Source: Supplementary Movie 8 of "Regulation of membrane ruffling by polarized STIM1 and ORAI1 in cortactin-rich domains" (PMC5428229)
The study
The authors work with cultured cell lines and ask whether store-operated calcium entry, through the endoplasmic reticulum calcium sensor STIM1 and the plasma membrane calcium channel ORAI1, has a role in membrane ruffling and cell migration.

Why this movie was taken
It follows two proteins together in living wild-type U2OS cells (human osteosarcoma), transiently transfected with ORAI1-GFP (the calcium channel) and mCherry-CTTN (cortactin, an actin regulator the authors use as a marker of membrane ruffling). It is a single overlay panel. Green is presumably ORAI1-GFP and red mCherry-CTTN; the legend does not state the display colours, and the blue signal is not explained. No drug or gene knock-out is mentioned. Cells were in L-15 medium with 10% serum at 37 °C, under wide-field epifluorescence, one image every 3 s for about 10 min (203 frames). No clock or scale bar is visible in the frames supplied.

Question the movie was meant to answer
Where are ORAI1 and cortactin in the cell, and how do their signals change over time relative to each other as the cell edge moves?

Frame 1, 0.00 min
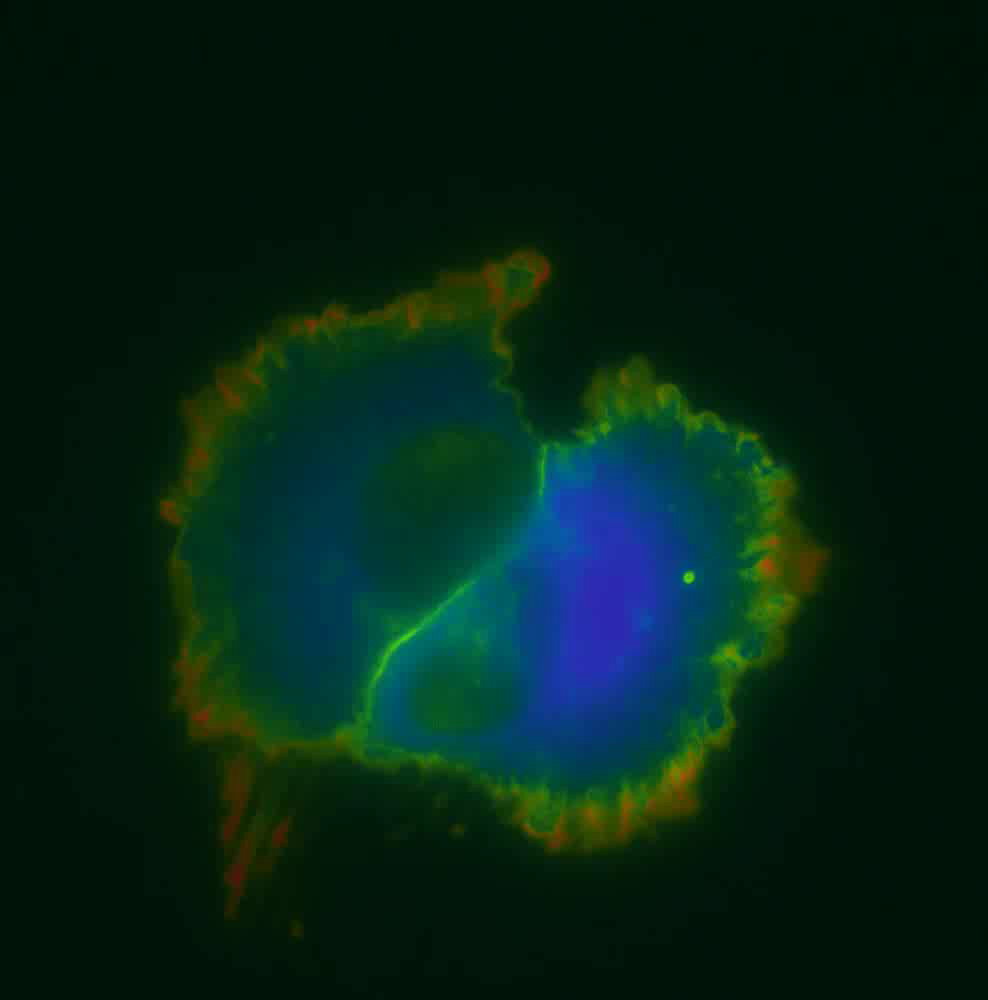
Two neighbouring U2OS cells are building actin-rich protrusions along most of their free edges but not where they touch. In ruffling, Arp2/3 nucleates branched actin that pushes the membrane out, and cortactin binds Arp2/3 and stabilises the branches; protrusions that fail to adhere lift and fold back. ORAI1 is the plasma membrane pore of store-operated entry: when endoplasmic reticulum calcium falls, STIM1 gathers at ER–membrane contacts and opens it. The movie asks whether the channel accompanies cortactin as edges move; it reports ORAI1 location, not calcium flow.

Cortactin, presumably the mCherry signal, is concentrated in the scalloped outer margins, whereas ORAI1-GFP occupies the same margins, extends slightly inward and draws a sharp line along the cell–cell contact, where cortactin is faint. ORAI1 level therefore does not simply follow cortactin level, though this says nothing about whether one needs the other. The contact may partly look bright because two apposed membranes are seen edge-on in wide-field, and folded ruffles could gain signal the same way. Cortactin-bearing streaks beyond the larger cell are probably retraction fibres or part of a thin protrusion. The small ORAI1-positive ring in the other cell, which also carries some cortactin, may be an internalised vesicle. The third label fills the cytoplasm around the nuclei, and its identity is unknown. One frame cannot show which edges are advancing.

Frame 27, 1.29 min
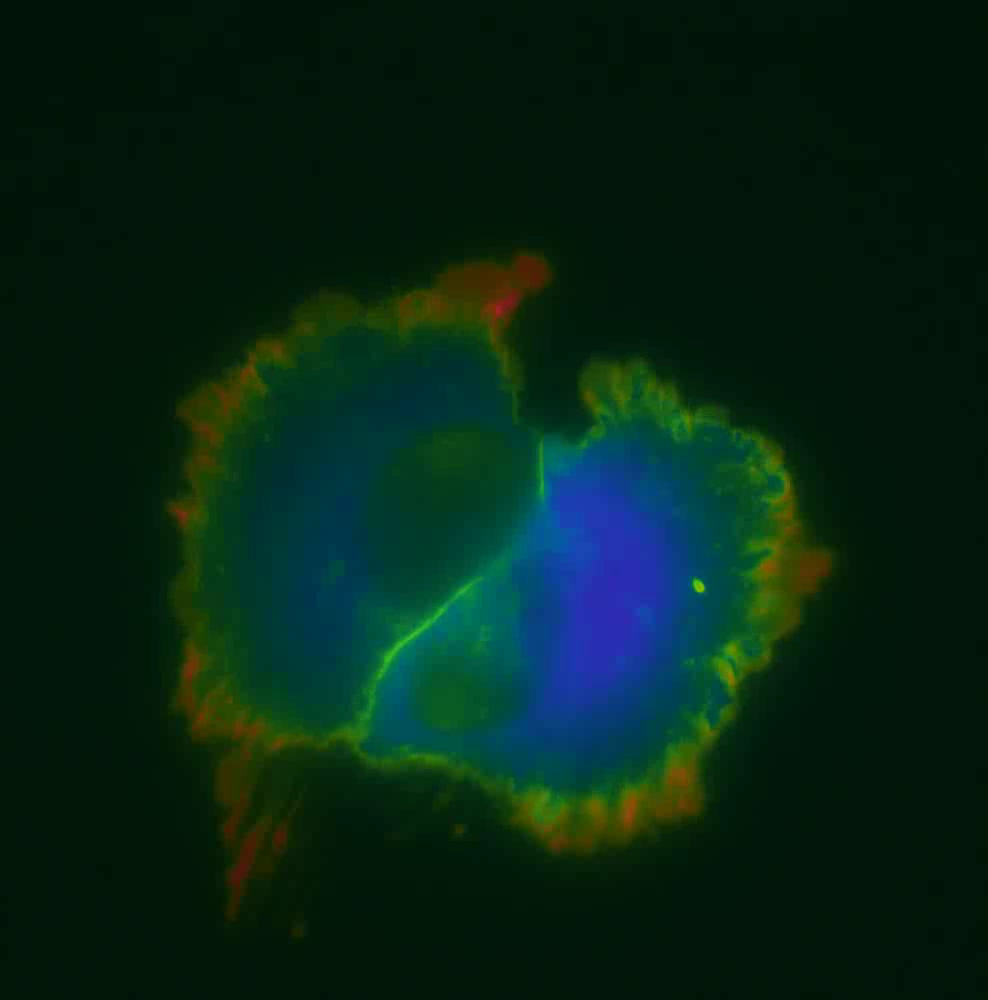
The two cells are remodelling their free edges locally rather than moving as whole bodies: lobes form and reshape within a minute while the nuclei and the ORAI1-lined contact barely shift. This speed fits actin assembly and turnover in ruffles.

The clearest change is at the larger cell's upper corner. The tip starts as a cortactin-outlined loop filled with ORAI1. The loop crumples from about 0.3 min and cortactin gathers into a compact focus at the protrusion's base, strongest at about 1.0–1.2 min, while a thinner, evenly cortactin-labelled sheet replaces the tip. ORAI1 in the protrusion falls over the same minute, leaving a thin rim around the tip by about 1.1 min. Branched actin is probably concentrating as the loop folds back. A thicker fold alone should brighten both proteins, so their opposite changes favour a real gain of cortactin. Elsewhere, the same cell extends faint lobes from its upper and outer edges, and its scalloped border beside the gap smooths. The smaller cell's ruffles rearrange, still carrying ORAI1.

The ORAI1-positive ring becomes a compact, elongated spot by 0.2 min and stays so, with cortactin on it throughout. It is perhaps a macropinosome-like vesicle with actin around it, though tilt or focus could explain the shape.

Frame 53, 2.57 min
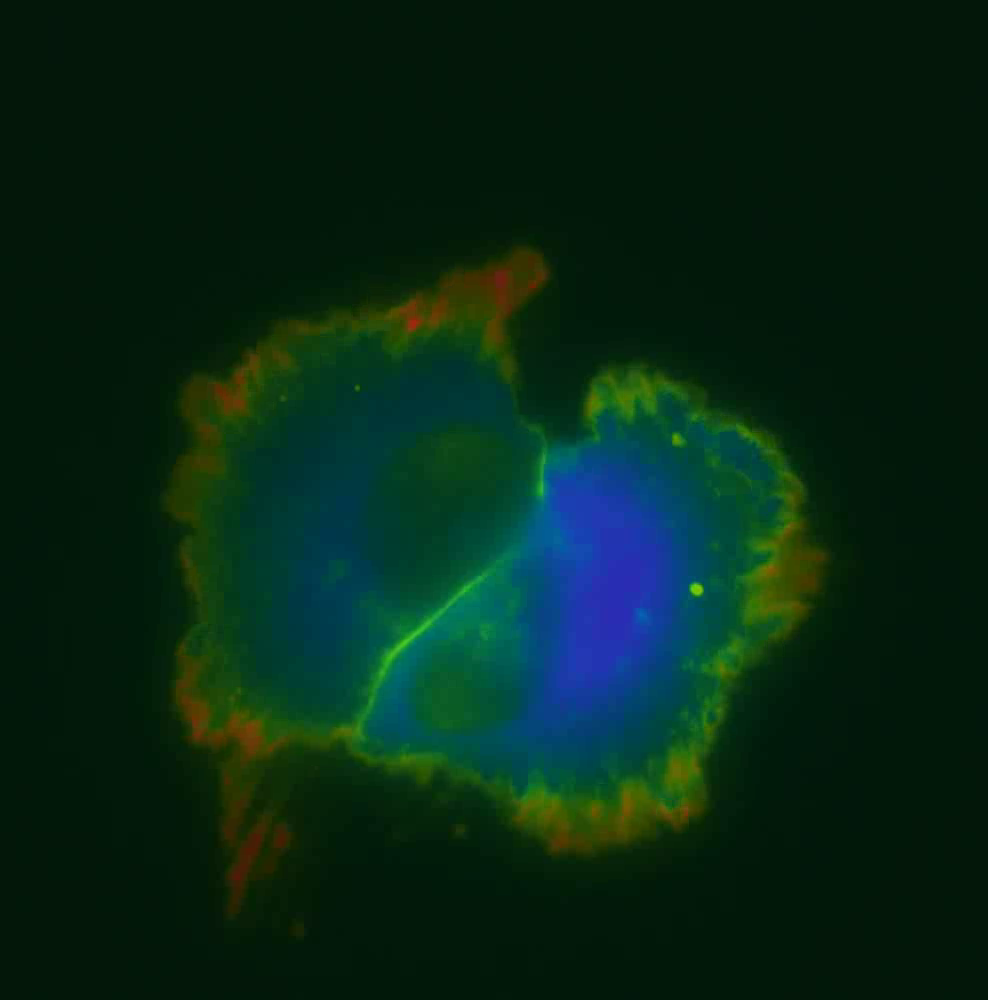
The cells keep recycling ruffles in place: protrusive activity shifts along their margins while the nuclei and ORAI1-lined contact stay almost still. In the larger cell, the cortactin focus at the base of the upper protrusion fades by about 1.7 min, and another builds farther along that margin by 2.4–2.6 min, again without a matching ORAI1 rise. Branched-actin assembly has probably moved to a new site. A faint neighbouring lobe withdraws, while broad lobes carrying both proteins spread from the outer side.

In the smaller cell, a compact spot carrying both ORAI1 and cortactin forms just behind the upper ruffles by 1.9 min and persists. Folding membrane may have pinched off a macropinosome or other endocytic vesicle carrying the channel inward and still wearing actin, although a persistent membrane fold would look similar and closure is not resolved. The older spot rounds up without getting smaller and its cortactin strengthens relative to ORAI1. Shrinkage is therefore unlikely; shape, tilt or focus explains its outline better, while actin seems to be gathering on it.

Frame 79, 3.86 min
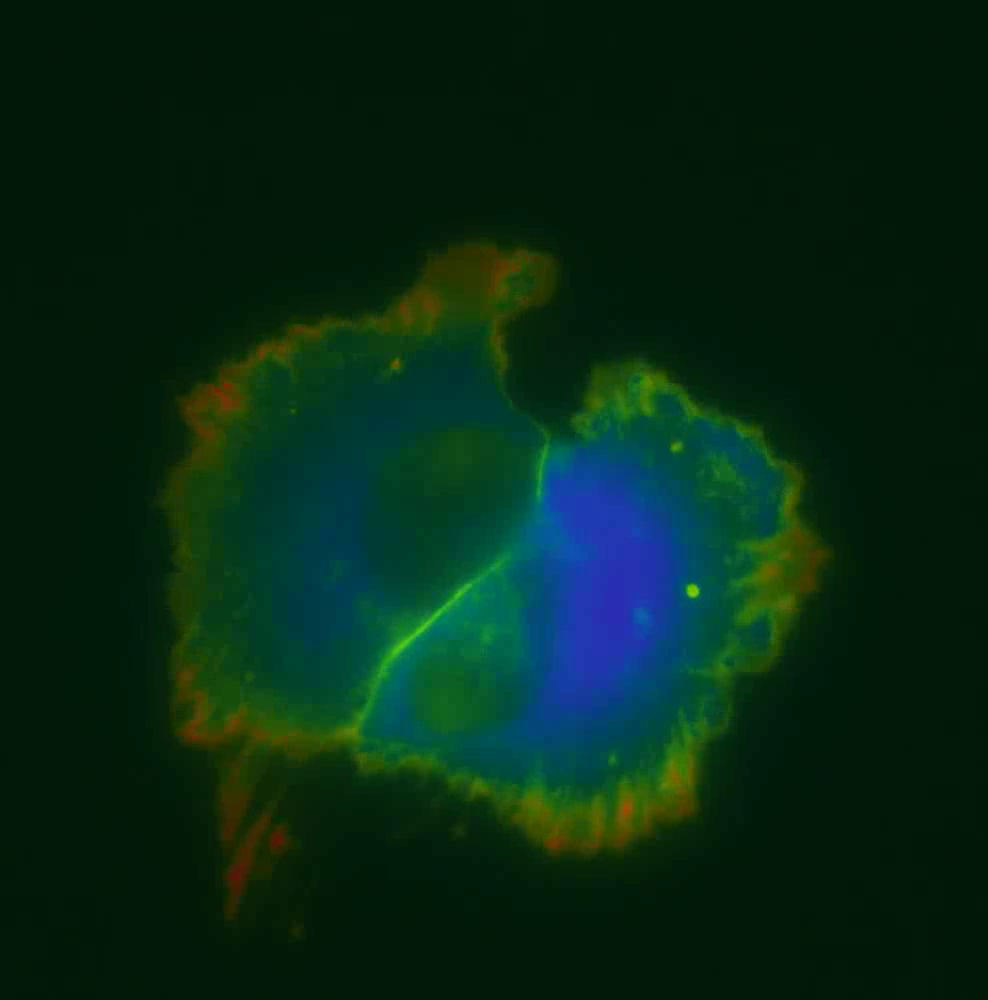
The larger cell takes apart one ruffle and spreads the membrane into a sheet, apparently drawing some material inward. Along its upper margin the concentrated cortactin disperses while the narrow protrusion broadens into a wide, faint lobe, and ORAI1 becomes clearer at the tip by 3.7 min. A dense, folded actin network has probably been remodelled into a flatter protrusion.

A cortactin-rich spot separates by about 3.0 min from the focus that had built farther along the upper margin, and moves steadily toward the cell body. An ORAI1-bearing streak already lies behind that focus; the spot travels along it, the streak shortens, and by about 3.6 min both proteins share one compact body. This fits a membrane fold or vesicle being drawn in with actin on its surface. In other cells, new macropinosomes emerge from the base of ruffles coated in actin (PMC8590015). Closure is not resolved here. The same cell's outer scallops merge into a smoother edge.

In the smaller cell, an ORAI1-positive ridge behind the outer edge breaks into a mesh with little cortactin, probably collapsing membrane folds. Its two older spots, which still carry both proteins, the nuclei and the contact barely move.

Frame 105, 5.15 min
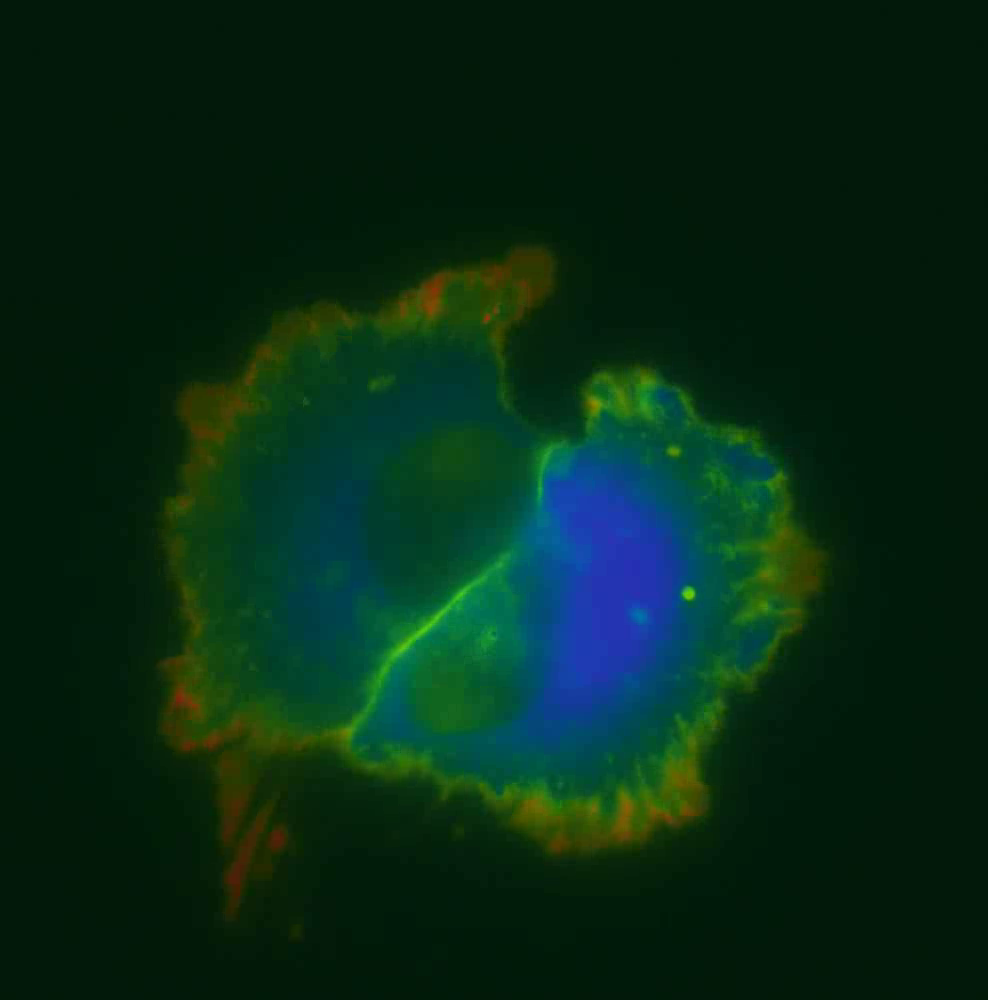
The smaller cell now appears to bleb as well as ruffle. At its upper outer margin, a smooth bulge rich in the unidentified third label appears by 4.3 min, is largest near 4.5 min, then flattens into the edge by about 5 min. Its little cortactin and faint ORAI1 rim fit cytoplasm pushed outward under pressure where membrane has separated from its actin cortex. ORAI1 may simply look dim there because the membrane is unfolded. A second such pocket opens beside the upper ruffles from about 4.7 min.

In the larger cell, cortactin gathers at the tip of the upper protrusion by 4.5 min, then a smooth lobe with evenly spread cortactin extends beyond it, probably another folding-and-spreading cycle. The inward-moving spot elongates and loses most of its cortactin between about 4.2 and 4.9 min but keeps ORAI1. This strengthens the case for a vesicle shedding its actin while retaining the channel, although a tubule or membrane fold remains possible. At about 4.2 min two new cortactin-rich spots, without a matching ORAI1 rise, form at the base of the upper protrusion and start inward, so the first was not unique. The nuclei stay put, while the upper end of the contact begins to curve toward the smaller cell.

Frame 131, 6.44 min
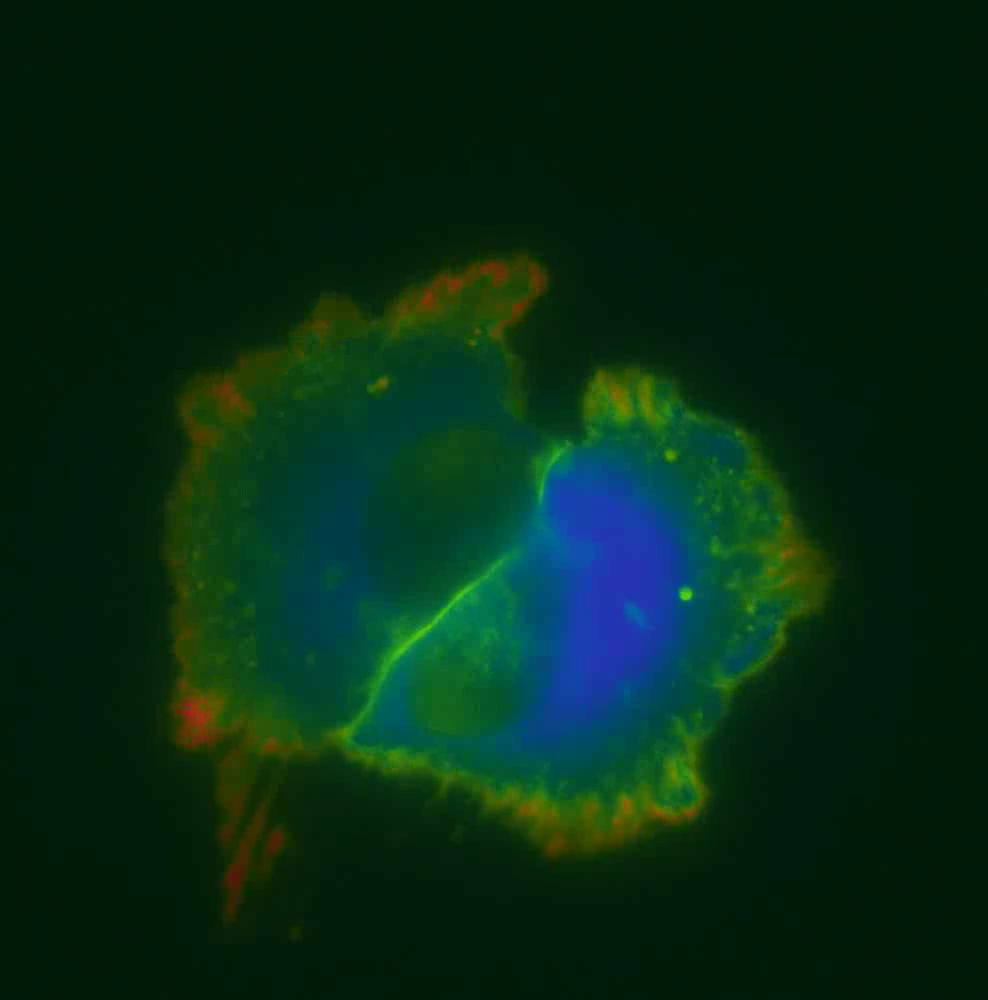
The smaller cell is rebuilding actin-rich edge where cortex-poor pockets had opened. The pocket beside its upper ruffles closes by about 5.6 min, and parallel folds carrying both proteins fill out there by 6.4 min. This fits a bleb being recovered by new cortex, though a pocket roofed by a moving fold would look similar. Cortactin ridges also appear across the smooth outermost lobe from about 5.8 min, while another pocket lower on that margin persists. The ORAI1 mesh behind the edge breaks into puncta, perhaps vesicles or remnants of collapsed folds.

In the larger cell, cortactin reaches the distal margin of the upper protrusion, and at the lower outer corner an arc condenses into a dense focus with little matching ORAI1, probably a contracting ruffle. Its edge facing the gap advances as a faint sheet. The cortactin spots at the base of the upper protrusion move inward, and in the leading one cortactin falls by nearly half while ORAI1 rises above its surroundings. This repeats the earlier spot's early cortactin-then-ORAI1 order, as expected of uptake with actin shed afterwards, though still unproven. The first internalised spot stays nearly still and regains strong cortactin by about 6 min, so shedding is not one-way; renewed actin on its surface would fit.

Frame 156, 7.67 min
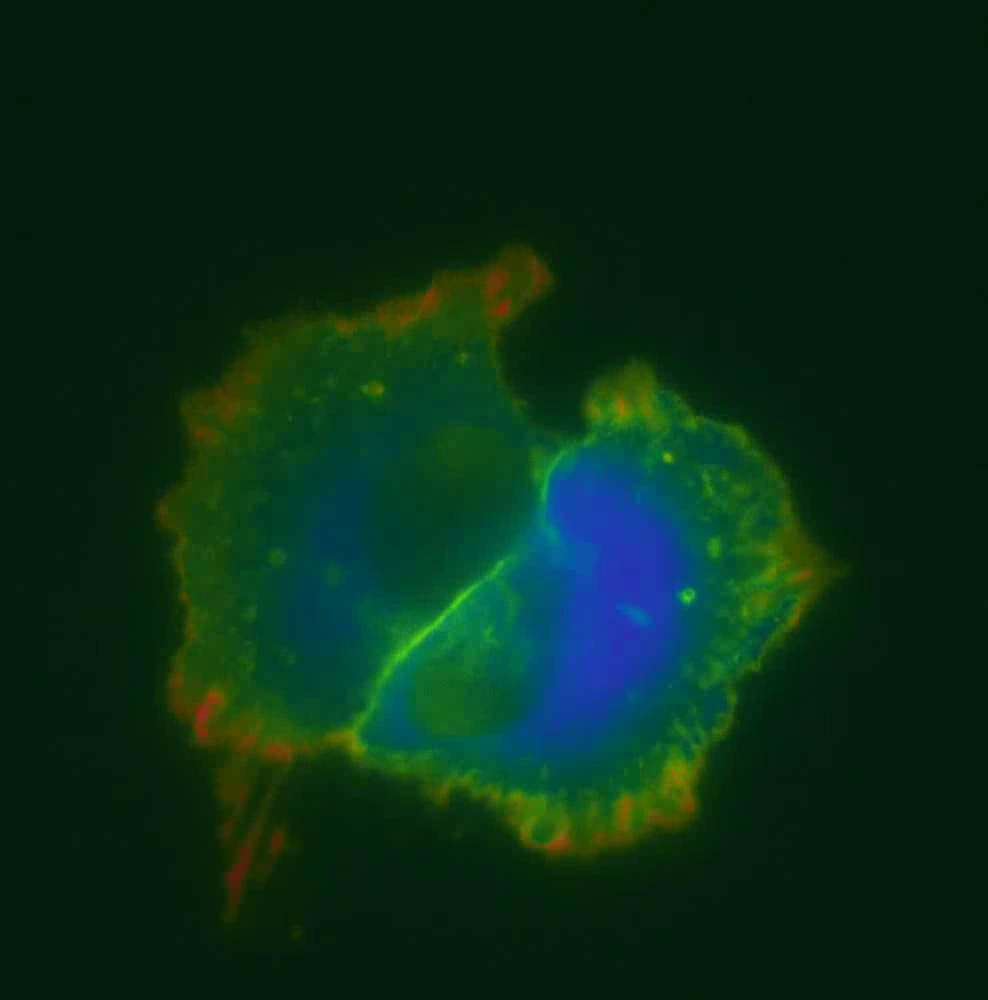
The cells are now withdrawing or consolidating several protrusions. In the larger cell, the sheet beside the gap, which had been advancing, retreats into a smooth concave edge, and the upper protrusion narrows to a tip with patchy cortactin. Local disassembly or pulling by contractile actomyosin would fit, probably where adhesion was weak. Its lower-corner cortactin focus peaks near 7.1 min and lengthens into a bar without a matching ORAI1 rise, as expected of a ruffle collapsing into a ridge.

In the smaller cell, the outermost lobe tapers to a point backed by ridges carrying both proteins, and the lower pocket shrinks as cortactin returns along its edge, supporting recovery of the actin cortex.

The oldest spot widens and opens into a ring again from about 7.3 min as its cortactin declines faster than its ORAI1, so its earlier compaction was not lasting shrinkage. Loss of a tight actin coat could let a vesicle relax, though focus could contribute. A larger ring, outlined strongly by cortactin and weakly by ORAI1, forms within the lower ruffles from about 7.4 min, perhaps a forming macropinosome or a looped fold. One small spot from the base of the upper protrusion keeps moving inward, losing cortactin and gaining ORAI1. ORAI1 still lines the nearly stationary contact, with a weaker cortactin line that has strengthened since the start.

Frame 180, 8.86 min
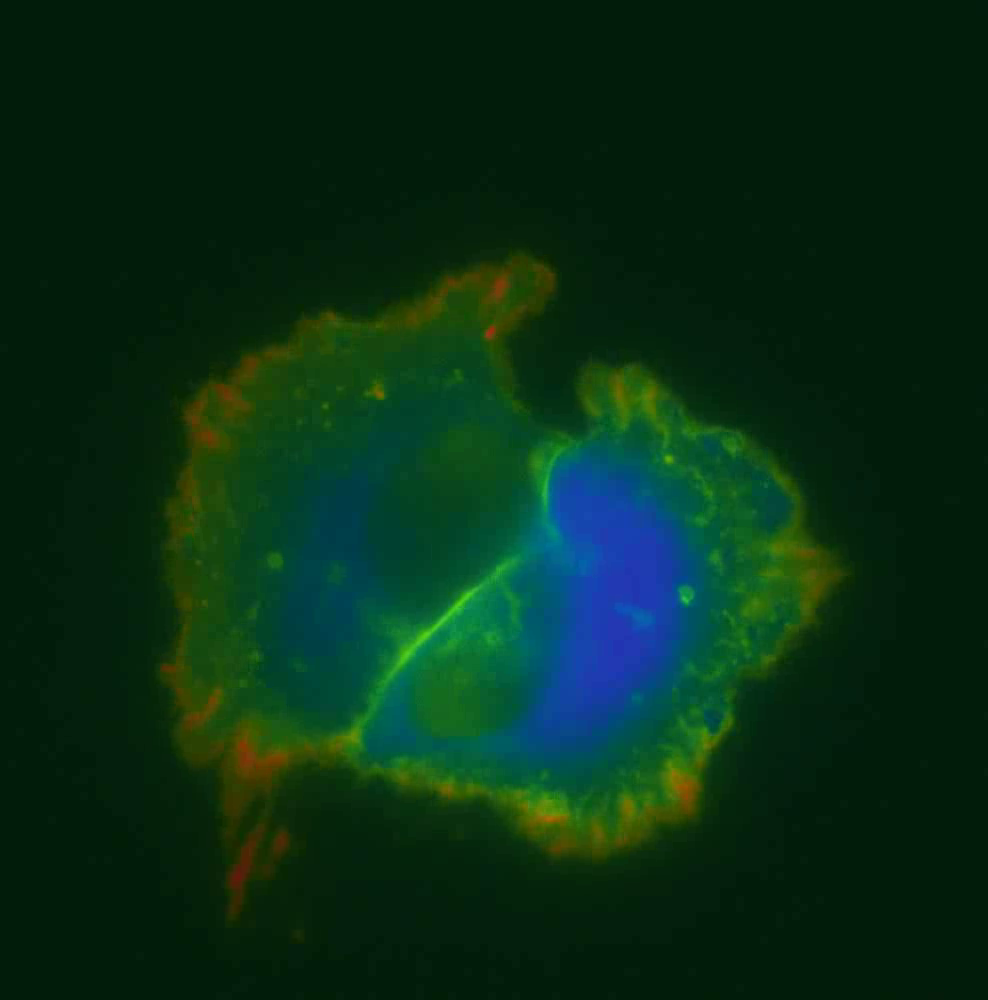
The smaller cell is resorbing one ruffle while opening new cortex-poor pockets, so edge repair and edge rupture go on side by side. The cortactin-rich ring in its lower ruffles flattens from about 8 min, closes up by about 8.5 min and is gone by 8.86 min, replaced by folds carrying both proteins. My possible macropinosome there was therefore more likely a looped fold or a cup that failed to close. Along the upper outer margin, a pocket rich in the third label, with only a thin rim of ORAI1 and cortactin, becomes distinct by 8.66 min as the edge rounds outward, and a smaller one appears lower down. Both fit new blebbing, probably where the cortex weakened.

In the larger cell, cortactin at the lower corner spreads into oblique ridges while a new focus builds at the base of the trailing streaks from about 8.4 min, again without a matching ORAI1 rise. Another dense cortactin focus contracts to the base of the upper protrusion, brightest at 8.4–8.7 min, and slides toward the cell body with ORAI1 low in it. Its first internalised spot becomes an irregular cluster, perhaps a vesicle fragmenting or tubulating, though focus could contribute. The smaller cell's oldest ring persists but has lost most of its cortactin. ORAI1 still lines the contact.

